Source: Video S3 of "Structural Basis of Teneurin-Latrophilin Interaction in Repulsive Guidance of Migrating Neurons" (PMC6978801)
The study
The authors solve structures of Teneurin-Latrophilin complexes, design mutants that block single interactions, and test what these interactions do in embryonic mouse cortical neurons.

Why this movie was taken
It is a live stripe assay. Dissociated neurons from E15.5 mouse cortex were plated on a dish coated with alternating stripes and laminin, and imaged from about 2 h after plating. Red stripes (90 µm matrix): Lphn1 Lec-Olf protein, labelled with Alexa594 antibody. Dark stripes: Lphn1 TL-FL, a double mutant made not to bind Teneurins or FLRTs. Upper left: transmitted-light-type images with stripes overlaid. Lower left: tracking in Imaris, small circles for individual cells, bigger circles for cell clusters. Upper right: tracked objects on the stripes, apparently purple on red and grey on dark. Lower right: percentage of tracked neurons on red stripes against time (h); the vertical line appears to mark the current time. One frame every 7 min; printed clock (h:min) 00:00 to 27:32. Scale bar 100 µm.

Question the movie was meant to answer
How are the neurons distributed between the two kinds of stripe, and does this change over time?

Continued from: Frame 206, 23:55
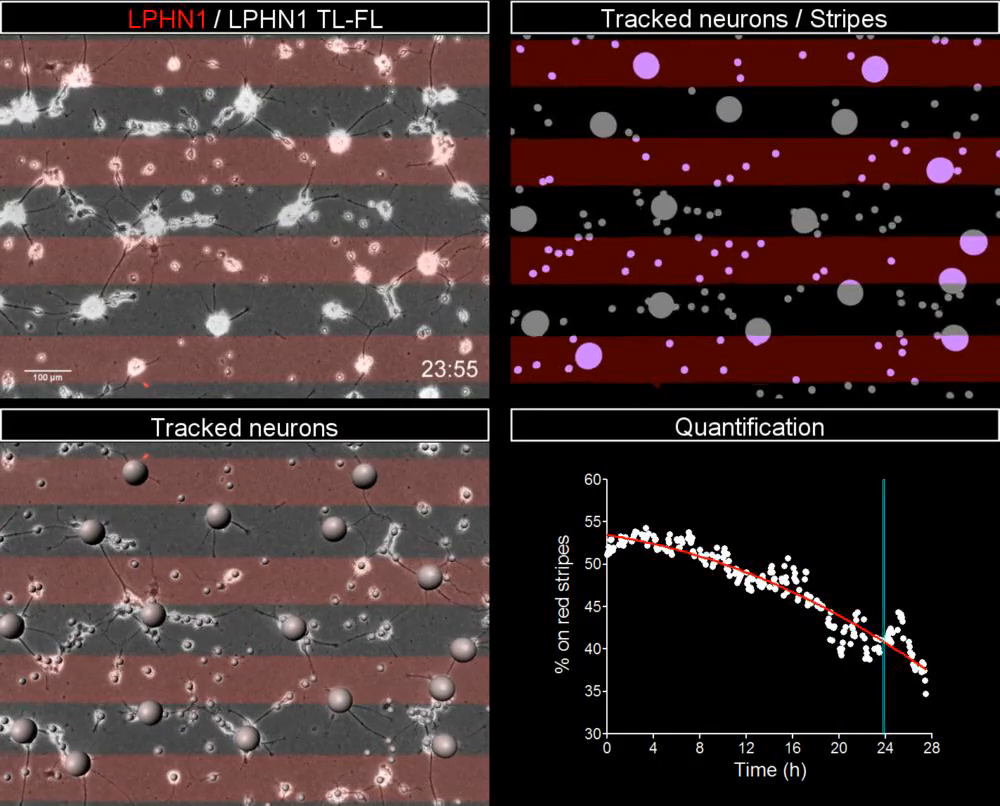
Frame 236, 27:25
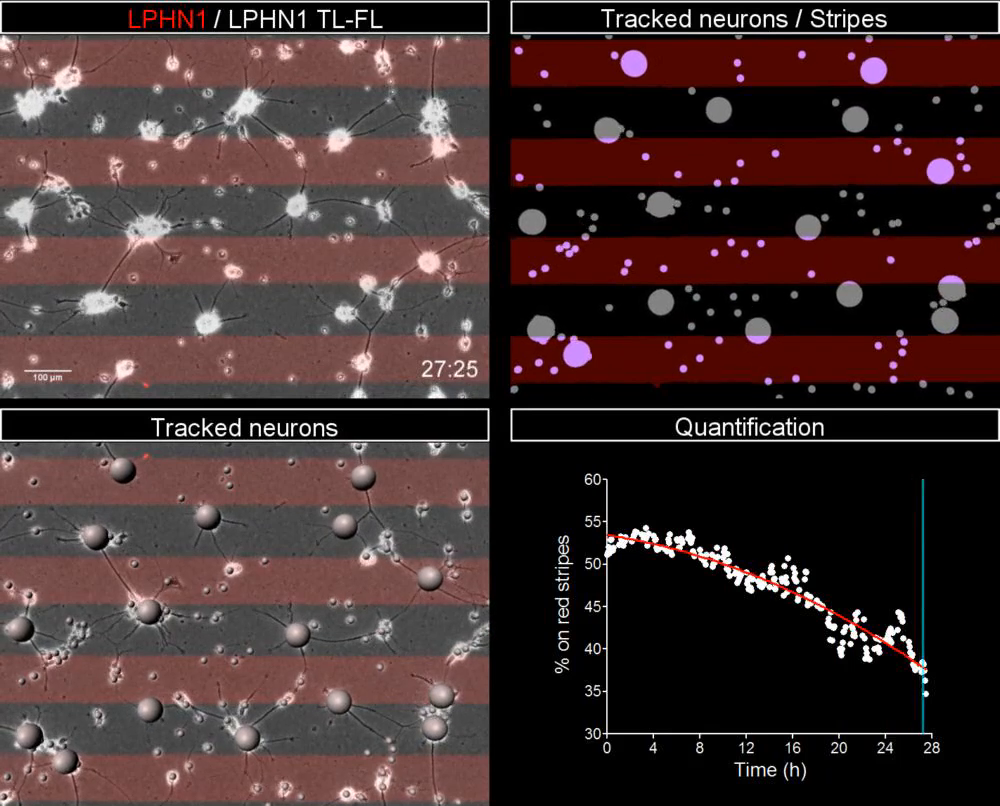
The neurons are consolidating into compact hubs joined by long processes, but they do not move further off wild-type Lphn1. On mutant stripes, a loose chain rounds up, an elongated aggregate becomes nearly spherical, and the central aggregate takes in much of its side chain. Here cohesion and process tension outweigh soma-substrate grip.

Pulling still does not fix direction. One group on a mutant stripe and one on wild-type Lphn1 approach each other and form a column across the border, while an aggregate on the edge of wild-type Lphn1 shifts only a few micrometres toward the mutant side. Others remain deep in wild-type stripes.

The tracked share rises to about 44% near 25 h, then falls to about 38%, but this fall is mostly bookkeeping. One cluster on the mutant side of a border, scored as wild-type by the offset stripes, stops being counted as a cluster after 26:29. Another, still about 20 µm inside wild-type Lphn1, slides across the misplaced border. By phase-bright cell area, about 42% lies on wild-type Lphn1, no less than at 23:55, against a no-preference level of 53–54%. The bias has therefore levelled off, which fits mild repulsion, or weaker grip, held in check by cohesion and anchorage; a double mutant cannot separate Teneurin from FLRT binding.

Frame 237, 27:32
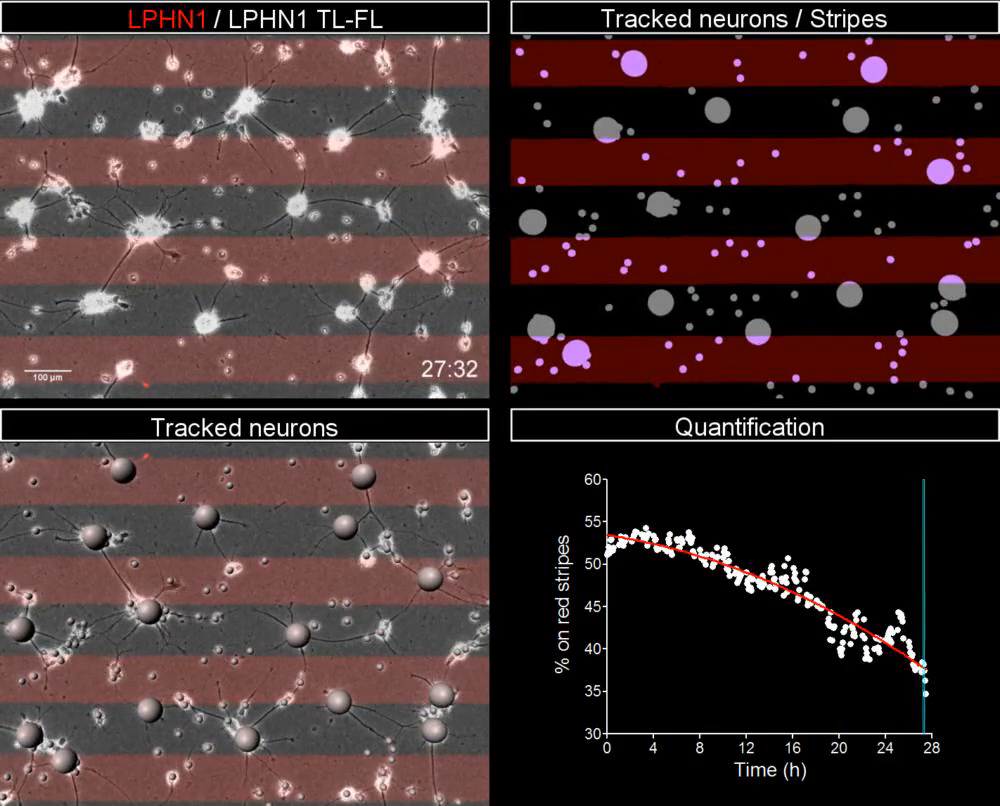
The neurons do not visibly reorganize in these last 7 minutes. The aggregates, the processes linking them and the column of cells across a border all hold their positions, which fits slow movement of cohesive groups over hours.

The plot's last points drop from about 38% to 35%, but this is scoring at misplaced borders. On the stripes beneath the cells, tracked single cells stay split almost evenly and 6 of 16 clusters stay on wild-type Lphn1. The hours-long decline is therefore stronger evidence than this final dip, and its size is better judged from phase-bright cell area, which goes from about 54% to 42% on wild-type Lphn1, than from the plotted 35%.

Overall, the neurons start spread as the stripe areas predict, gather into linked aggregates and gradually come to favour mutant Lphn1, mainly between about 8 and 21 h, though many remain on wild-type. That supports weak repulsion, or poorer grip, through Teneurin and/or FLRT binding, with clusters often moving as units in either direction. The movie cannot say which partner acts, or separate repulsion from weaker adhesion.

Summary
Embryonic cortical neurons attach to laminin, stick to one another, grow processes and pull neighbours together, probably through actomyosin tension. The stripes add wild-type Lphn1, which can bind neuronal Teneurins and FLRTs, or a mutant designed to bind neither. At 00:00 the neurons are mostly round, with 51–53% tracked on wild-type Lphn1, as expected from stripes that cover 53–54% of the field. During the first 7 h they regroup without a clear preference. By 10:30 clumps are tighter, fine processes cross borders and the share is about 49–50%. Several border groups then move onto mutant Lphn1, often after contact or a process has reached across, though one moves deeper onto wild-type after fusing with cells there (21:14). By 17:16 the share is about 46%, and by 21:14 roughly 41–43%. After that the groups mainly compact into hubs joined by long processes, and the bias levels off. Some groups stay deep in wild-type stripes throughout, so cohesion and anchorage seem to compete with a weak surface bias.

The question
The movie answers this clearly for direction, and partly for size, timing and cause. The neurons begin distributed as the stripe areas predict (00:00), fall below that from about 10 h (10:30, 17:16) and end favouring mutant Lphn1 (27:32). The shift is gradual and incomplete. Visible crossings by border groups support the plot, so it is not only counting. The plotted size is less certain: the tracked-objects panel lays mirrored cell positions over unmirrored stripes, shifting borders by about 27 µm, and the plotted values fit these offset stripes best, with each cluster counted as about 8–10 cells. On the stripes beneath the cells, phase-bright cell area goes from about 54% to 41–42% on wild-type Lphn1 and flattens after about 21–24 h; the final fall to 35% is scoring. The result fits repulsion or weaker grip through Teneurin and/or FLRT binding, without separating them; this is one field. A review covering this work reports that Lphn1 stripes repel cortical neurons, that the double mutant elicits no response, and that in an earlier study Lphn3 repelled cortical neurons through FLRTs (PMC7527468).

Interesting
1. Clusters may carry most of the bias. On the stripes beneath them, about 6 of 16 clusters lie on wild-type Lphn1 at 27:32, while remaining single cells are near 51%, close to the no-preference level. Low confidence: few clusters, many at borders, and fusion can pull either way (21:14). Test: plate sparsely or block cadherins, and score clusters by cell number on correctly registered stripes.

2. Processes cross wild-type stripes while somata shift away. In other work, Latrophilin binding repelled cortical neurons but not their axons (PMC7527468), so growth cones may tolerate the cue while somata are pulled toward firmer anchorage. Confident about crossing, unsure about cause. Test: label single neurons, measure growth-cone pausing and soma movement, cut processes by laser or inhibit myosin II, and measure adhesion strength.

3. The bias appears only after hours, then stalls. Neurons may need processes, clusters or restored surface receptors, and compact hubs may later lock cells in place. Changes in cell number could contribute: tracked objects fall from about 440 to 122, mostly by merging but perhaps also by death, and one cell appears to divide on mutant Lphn1 (about 23:13–23:41). Confident about the delay, low on cause. Test: pre-culture neurons before plating, follow surface Teneurin and FLRT, add death and progenitor markers, and use single-binding mutants.

